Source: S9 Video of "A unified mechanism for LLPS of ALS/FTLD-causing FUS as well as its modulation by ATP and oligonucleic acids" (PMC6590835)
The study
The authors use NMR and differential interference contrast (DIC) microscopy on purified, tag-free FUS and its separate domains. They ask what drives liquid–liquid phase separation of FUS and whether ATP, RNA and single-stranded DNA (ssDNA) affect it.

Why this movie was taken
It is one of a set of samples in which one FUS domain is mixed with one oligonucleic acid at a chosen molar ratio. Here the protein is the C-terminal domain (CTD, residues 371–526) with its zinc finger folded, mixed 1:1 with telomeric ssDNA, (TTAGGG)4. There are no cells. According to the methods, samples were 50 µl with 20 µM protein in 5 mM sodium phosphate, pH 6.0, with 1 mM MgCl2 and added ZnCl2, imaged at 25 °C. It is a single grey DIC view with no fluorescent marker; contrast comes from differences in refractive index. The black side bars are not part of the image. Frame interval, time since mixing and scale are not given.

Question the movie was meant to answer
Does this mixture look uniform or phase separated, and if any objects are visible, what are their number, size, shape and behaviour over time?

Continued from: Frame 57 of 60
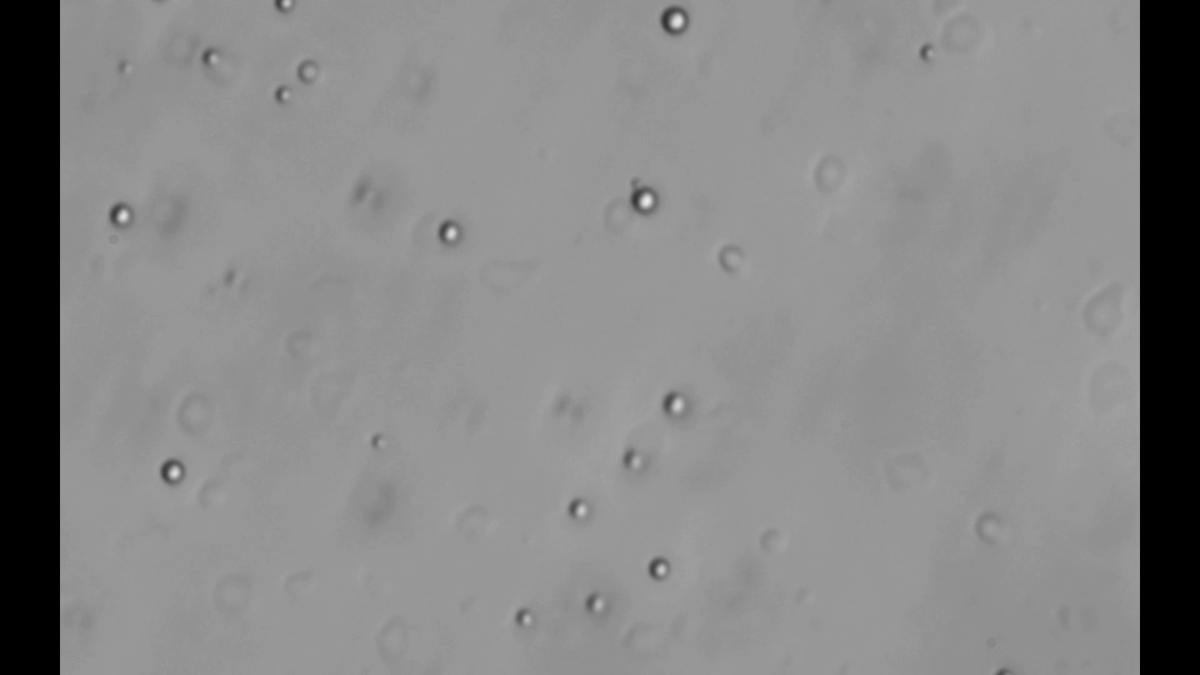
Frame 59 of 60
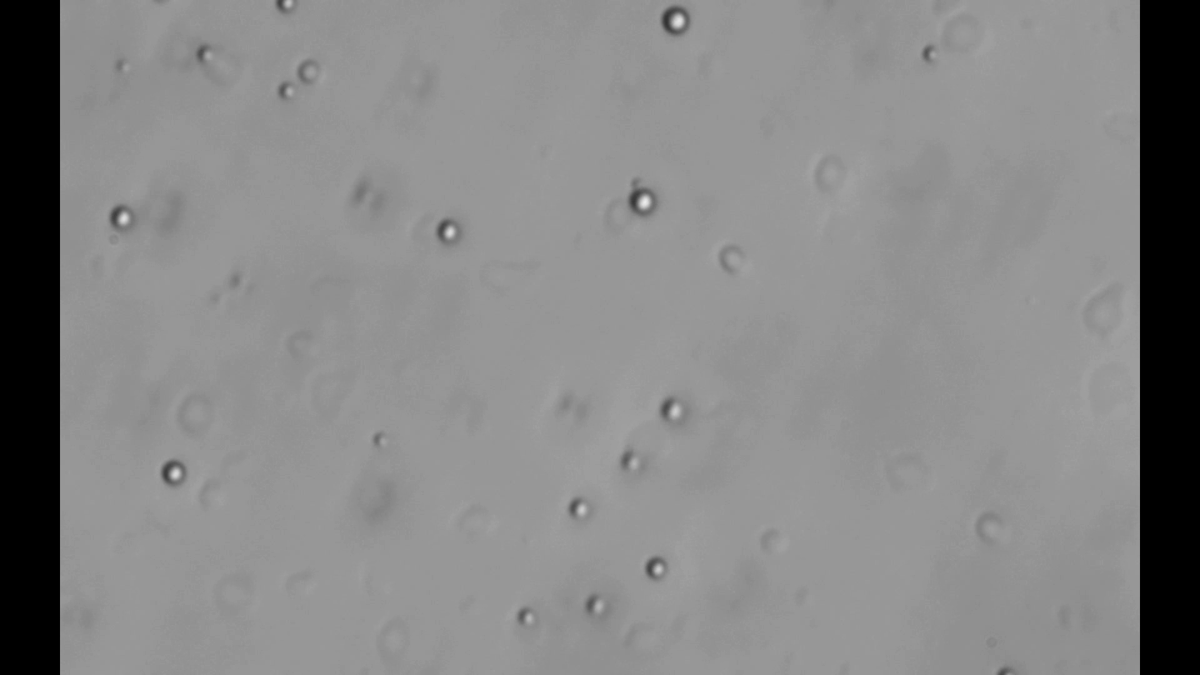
The CTD–DNA condensed phase ends with two populations: droplets still wandering by Brownian motion, and three that have been captured and are fading in place. The free ones remain nearly round and show no growth or dissolution. A mid-field droplet and a small upper-cluster one move about a quarter to a half of their diameters, while the largest shift little. That small droplet edges toward its captured neighbour, but solution still separates them.

The tiny droplet remains at its large partner's rim, with barely any gap. Their long closeness may mean weak adhesion or only slow separation through a thin film; either way, they have not merged.

The mixture is phase separated, with droplets differing about two- to threefold in diameter. Probably arginine–DNA contacts hold them together without the prion-like domain. In other work, the third RGG region of FUS binds the telomeric G-quadruplex (PMC5809584), but whether this strand is folded here cannot be seen. Roundness favours a liquid, and the captured droplets, wider and paler than when free, hint that the material can spread. Neither is proof, because focus also changes contrast and no fusion was seen.

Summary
Mixed 1:1, the FUS C-terminal domain and telomeric DNA form droplets in a dilute solution. Probably several RGG arginines bind each DNA and each DNA bridges several proteins, a network that needs no prion-like domain. Droplets are present from frame 1, so their formation was not recorded. Free droplets wander by Brownian motion through frame 59: their mean squared displacement grows almost in proportion to elapsed images over the shorter lags, and the largest move least.

Three droplets leave this population. Two lose their bright centres by frame 4 and then stay fixed; a third, in the upper cluster, stops abruptly near frame 39 and fades from then on. Their steps become about ten times shorter than those of free droplets, and their contrast falls without recovery while their outlines end about 13–30% wider. They were probably captured by glass and are flattening. A tiny droplet reaches a large one's rim by frame 49 and then moves with it to frame 59, unmerged. No fusion is visible, and free droplets show no measurable growth or dissolution.

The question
The movie clearly answers that this mixture is phase separated rather than uniform: frames 1, 12, 26, 49 and 59 all show discrete bodies. Roughly 20 are recognisable per field. They are nearly circular, differ about two- to threefold in diameter and stay mostly separate; most jiggle, while three become fixed. Fainter rings move only with the slowly shifting sample, so they lie on the glass. Absolute size, concentration and rates are unavailable without scale or timing. The 60 frames hold only 31 distinct images, and the larger steps between the first three suggest longer gaps there.

The wider question is answered only partly. DIC cannot show composition, and this movie has no protein-only sample; in other work the domain alone does not phase separate (PMC11346406). Sister movies with plain T24 DNA, or with the zinc finger unfolded, also show droplets, so neither the telomeric sequence nor the folded finger seems essential. Spreading on glass would argue for liquidity, but fusion was not seen.

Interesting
Surface capture and spreading: arrest comes first and fading follows, in the same order in the droplet whose arrest was recorded. The faint fixed rings may be earlier arrivals that have flattened further. In other work, coverslips are passivated to stop coacervate droplets wetting glass (PMC11053090). Capture is well supported; spreading is probable but not proven, because one free droplet also widened and dimmed with focus, and slow dissolution of a stuck droplet could dim it too. Side-view confocal imaging with labelled DNA, on passivated and bare glass, would test this.

Persistent pairing: the tiny droplet approaches its large partner, then stays within a fraction of a diameter of contact while both move. Weak adhesion, a slowly draining solvent film, a stiff interior or separation in depth are possible; confidence is low. Optical tweezers could force contact, with zeta potential and FRAP measured across protein:DNA ratios.

Capture may bias what such samples show: glass steadily removes droplets, so counts and sizes in the focal plane could drift even if the condensed phase is stable. This is a guess; repeating the movie on non-stick glass would test it.

